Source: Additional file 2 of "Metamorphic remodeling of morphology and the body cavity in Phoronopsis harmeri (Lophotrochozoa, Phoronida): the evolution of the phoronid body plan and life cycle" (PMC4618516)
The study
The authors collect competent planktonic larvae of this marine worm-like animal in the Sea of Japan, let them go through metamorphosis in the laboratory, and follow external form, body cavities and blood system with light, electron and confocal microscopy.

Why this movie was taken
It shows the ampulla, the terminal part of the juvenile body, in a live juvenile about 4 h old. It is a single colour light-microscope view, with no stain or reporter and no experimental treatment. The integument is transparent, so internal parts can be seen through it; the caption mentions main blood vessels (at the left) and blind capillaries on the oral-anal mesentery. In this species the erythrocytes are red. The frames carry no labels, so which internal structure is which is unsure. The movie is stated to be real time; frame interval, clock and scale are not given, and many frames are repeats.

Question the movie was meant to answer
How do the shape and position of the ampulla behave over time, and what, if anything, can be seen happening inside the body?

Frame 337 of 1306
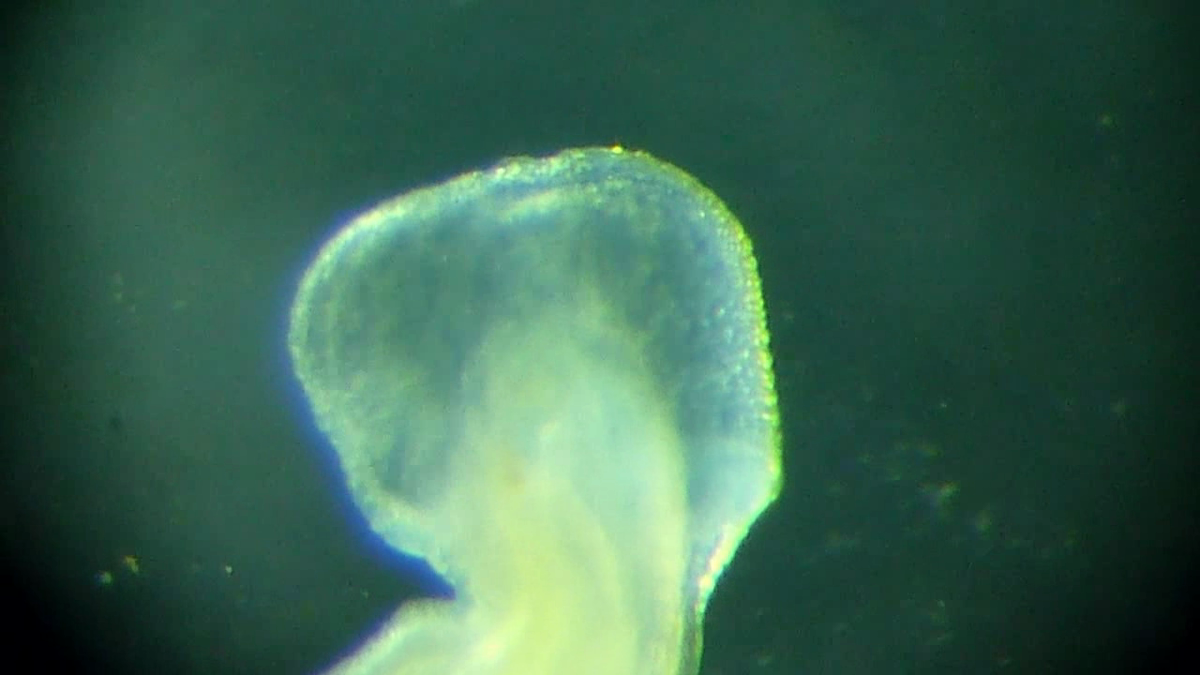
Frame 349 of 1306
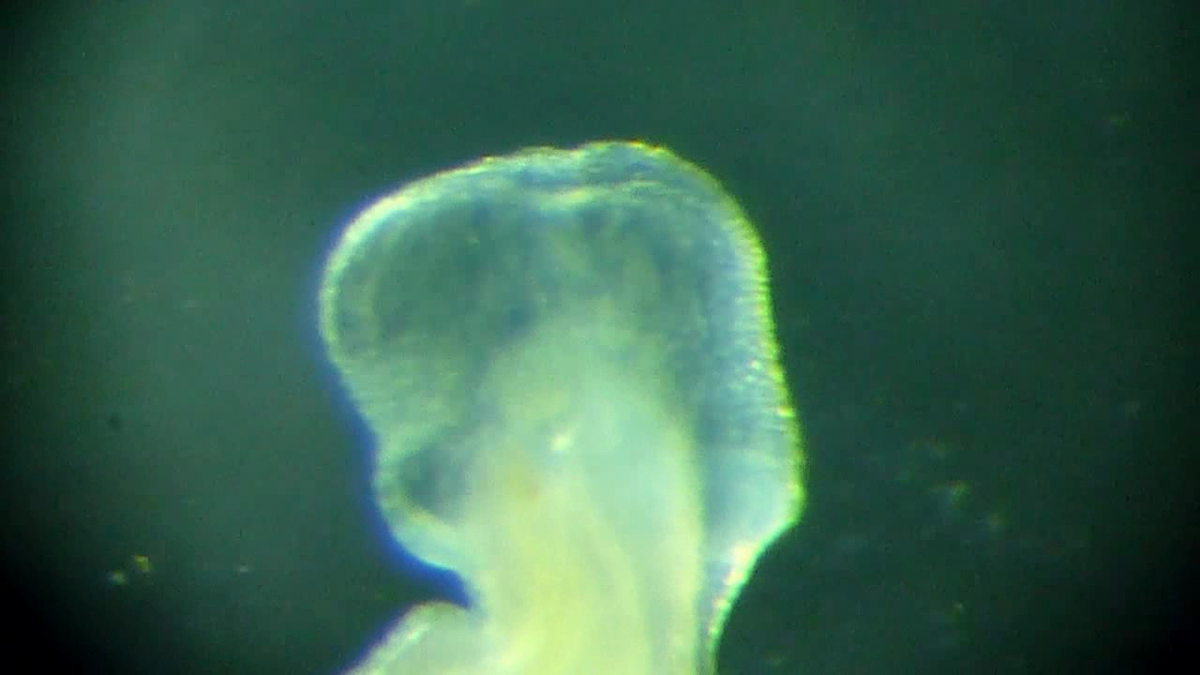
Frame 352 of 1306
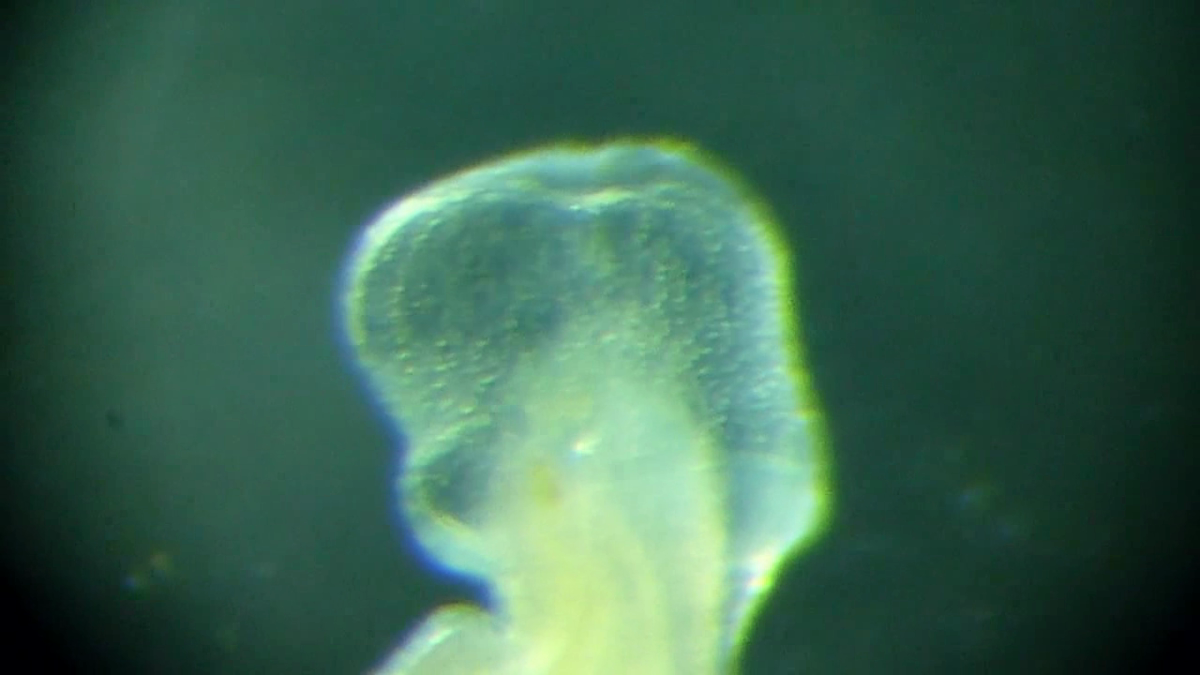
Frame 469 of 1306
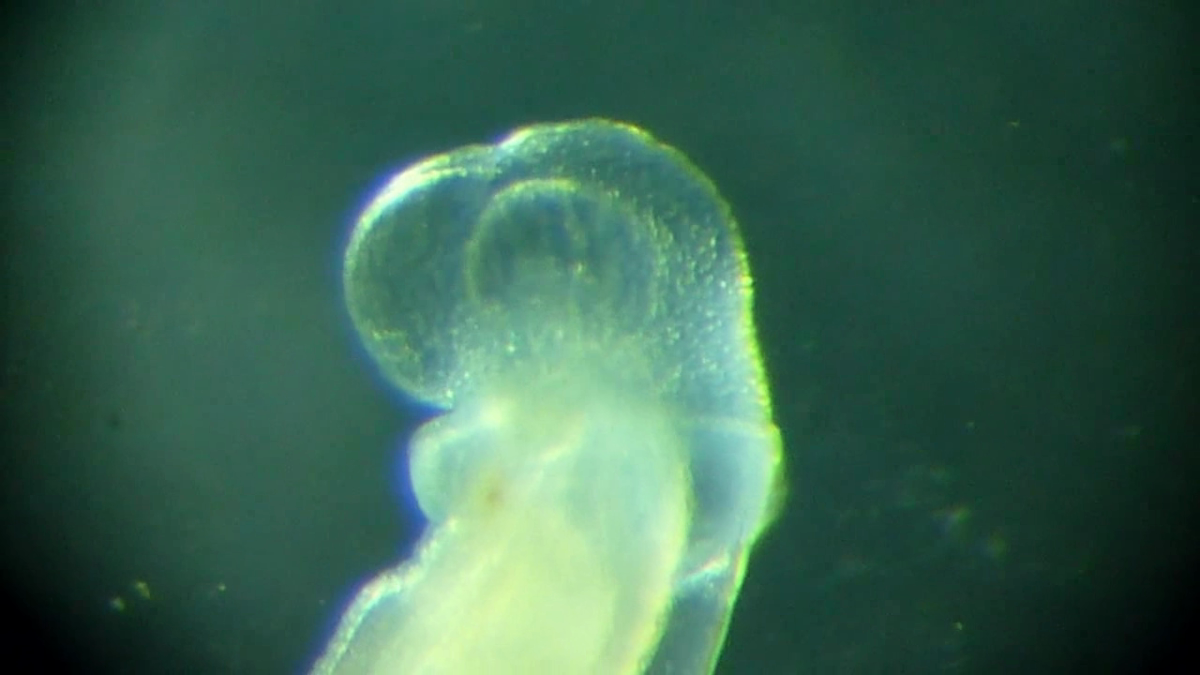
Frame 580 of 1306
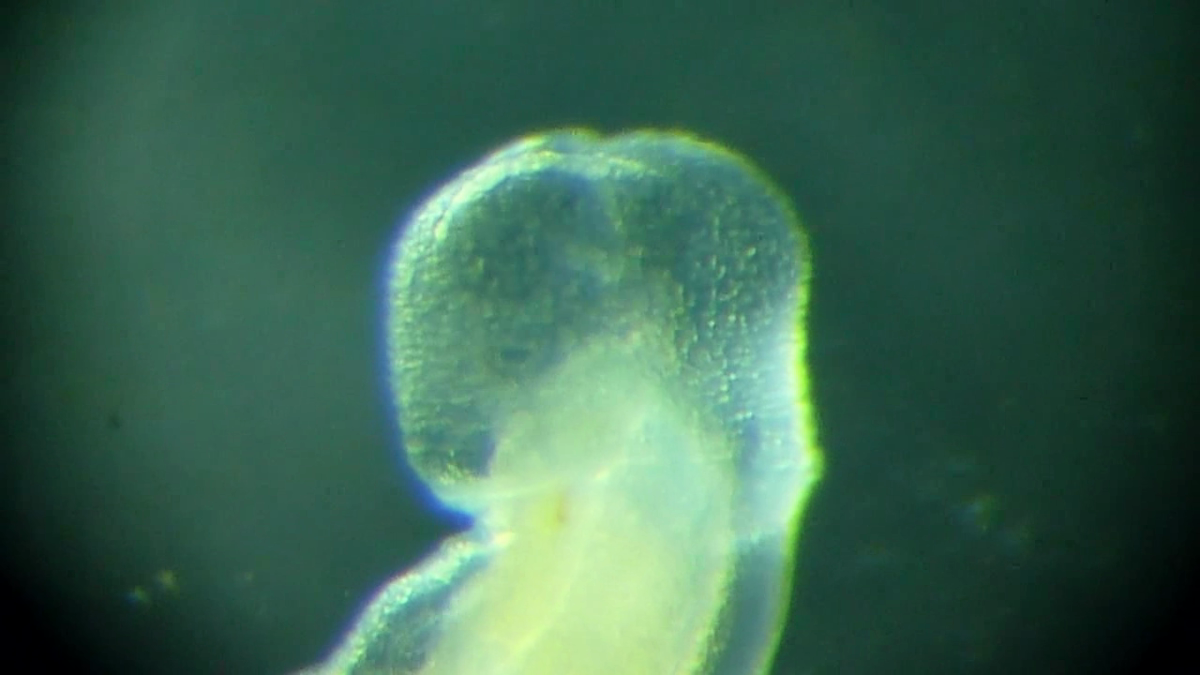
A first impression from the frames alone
Possible blind capillaries change length, perhaps in step with the earlier beat. Several tubes lengthen, a loop beside them swells and curls at about 409–430, the tubes are short by 448, and then they lengthen again. They match the blind capillaries named in the caption, though their identity is inferred. Extending the earlier collapse series (mean spacing about 58 frames) predicts a collapse near frame 437, close to this shortening. That would fit tidal filling and emptying by one pump, but it is a single event, and tilt and focus also change here.

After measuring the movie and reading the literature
Blind blood capillaries move inside a juvenile phoronid
In one live juvenile phoronid worm, one of several finger-like tubes that match the blind blood capillaries drawn by the authors shortens once by about half as seen in the picture, but the movie cannot show whether this is real emptying, tilting, or filling in step with the nearby beating vessel.

The test that the main claim needs, vessel and capillaries measured together, cannot be run in this movie. Nor could a second tube serve as comparison: six tracking starts on the lower tube disagree, so I withdraw the statement that it stays constant.

What is seen. Soon after metamorphosis the rear end of this worm is a transparent muscular bulb, the ampulla. A strand crosses its cavity, and near its inner end lie finger-like tubes with paired outlines and a loop, in frames 394-466. They match the blood capillaries that the authors draw in the ampulla in Figs 2d,e and 10b, and the caption says that such capillaries can be seen moving. Their identity is inferred; no red cells were seen in them.

One tube, in one event in one animal, shortens in projection. The distance from its tip to the strand falls from 97 px at frame 403 to 75 at 430 and 46 at 442, then regains about 9 px by 466. Four of six independent starts agree; two of six lose the tip. The loop widens and then curls at 409-433. A shared cycle in which several tubes lengthen, shorten and lengthen again is not shown.

What is untested is the cause. The bulb narrows and folds at the same time. Two of three wall-speck pairs converge by about 30% from 403 to 448, so movement and tilt explain part of the change. From 430 to 445 the tube loses about 32-44% in the consistent starts, and those pairs only 10-15%. This leaves room for real shortening or emptying, but the specks lie at another depth.

The earlier beat is real: the outline in front of the gut closes at frames 85, 145 and 205, every 60 frames. The caption already mentions this peristalsis, and regular contraction of the larval dorsal vessel is described in the same species (PMC3658900). Linking the tube to the beat needs about four unseen cycles. Counting from 205 gives 445; counting from an uncertain closing near 275 gives about 395 and 455. With the vessel closed half of the time, one overlap carries little weight. A later stretch showed no clear beat, and the other movie is too coarse.

Verdict: moving blind capillaries are in the source paper. One projected shortening is confirmed; its cause and any phase with the vessel are not. Volumetric imaging over several beats would decide.

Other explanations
1. Tidal filling and emptying in step with the gut-front vessel. FOR: a vessel with a period near 60 frames exists (3 closings); stepping 60 frames from 205 gives 445, by the end of the fast shortening at 430-442. AGAINST: this crosses four unseen cycles; the uncertain closing near 275 gives about 395 and 455 instead; the vessel is closed about half of each cycle, so chance overlap is likely; 0 of 1 events has vessel and tube measured together. About 10%, not excluded.

2. Contraction or emptying of a single capillary, unlinked to the beat. FOR: excess over the wall controls. AGAINST: one tube, one event; a neighbour's length is not measurable, so independence between tubes is not shown. About 20%.

3. Loss of focus at the tip alone. FOR: tubes fade in and out, and two of six starts lose the tip. AGAINST: fine-detail measure varies only 1.9-2.55 and the tip was tracked with correlation of at least 0.75 in a check. About 10% as sole cause.

4. Tubes are muscle or mesentery folds. AGAINST: paired outlines, rounded ends and the match with Figs 2d,e and 10b. About 10%.

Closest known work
PMC4618516 (source; passages and five figures opened): same movie, structures and statement that vessels and capillaries move; it differs in giving no timing, length or phase. PMC3658900 (passages opened): same species, live larvae, dorsal vessel with thick muscular wall and regular contractions; the ventral mesentery becomes the oral-anal mesentery; nothing in the passages read on capillary length. What is left as new is only a rough number: a vessel period near 60 frames and one capillary shortening in projection. Searches 10, 11, 21, 22, 28 and 29 found no open paper measuring filling of phoronid capillaries. To-and-fro filling of blind capillaries in adult phoronids is recalled from general texts, not tested.

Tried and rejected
Lower tube as an internal comparison: rejected, six starts disagree. Spot tracking of all specks: layers mixed, no single tilt correction. Fixed-row space-time strips: several tubes mixed. Later stretch 1111-1306: gut front and strand in view, but no clear repeated vessel collapse in registered strips, so no phase test and also no sign that the beat runs through the whole movie; the same method detects the beat in frames 1-250, though from another side. Frames 481-616: no resolvable tubes. The automatic gap detector fails after about 250 and is noisy at other angles. The silhouette left edge in a check was clipped and is not used. Only every third frame was available.

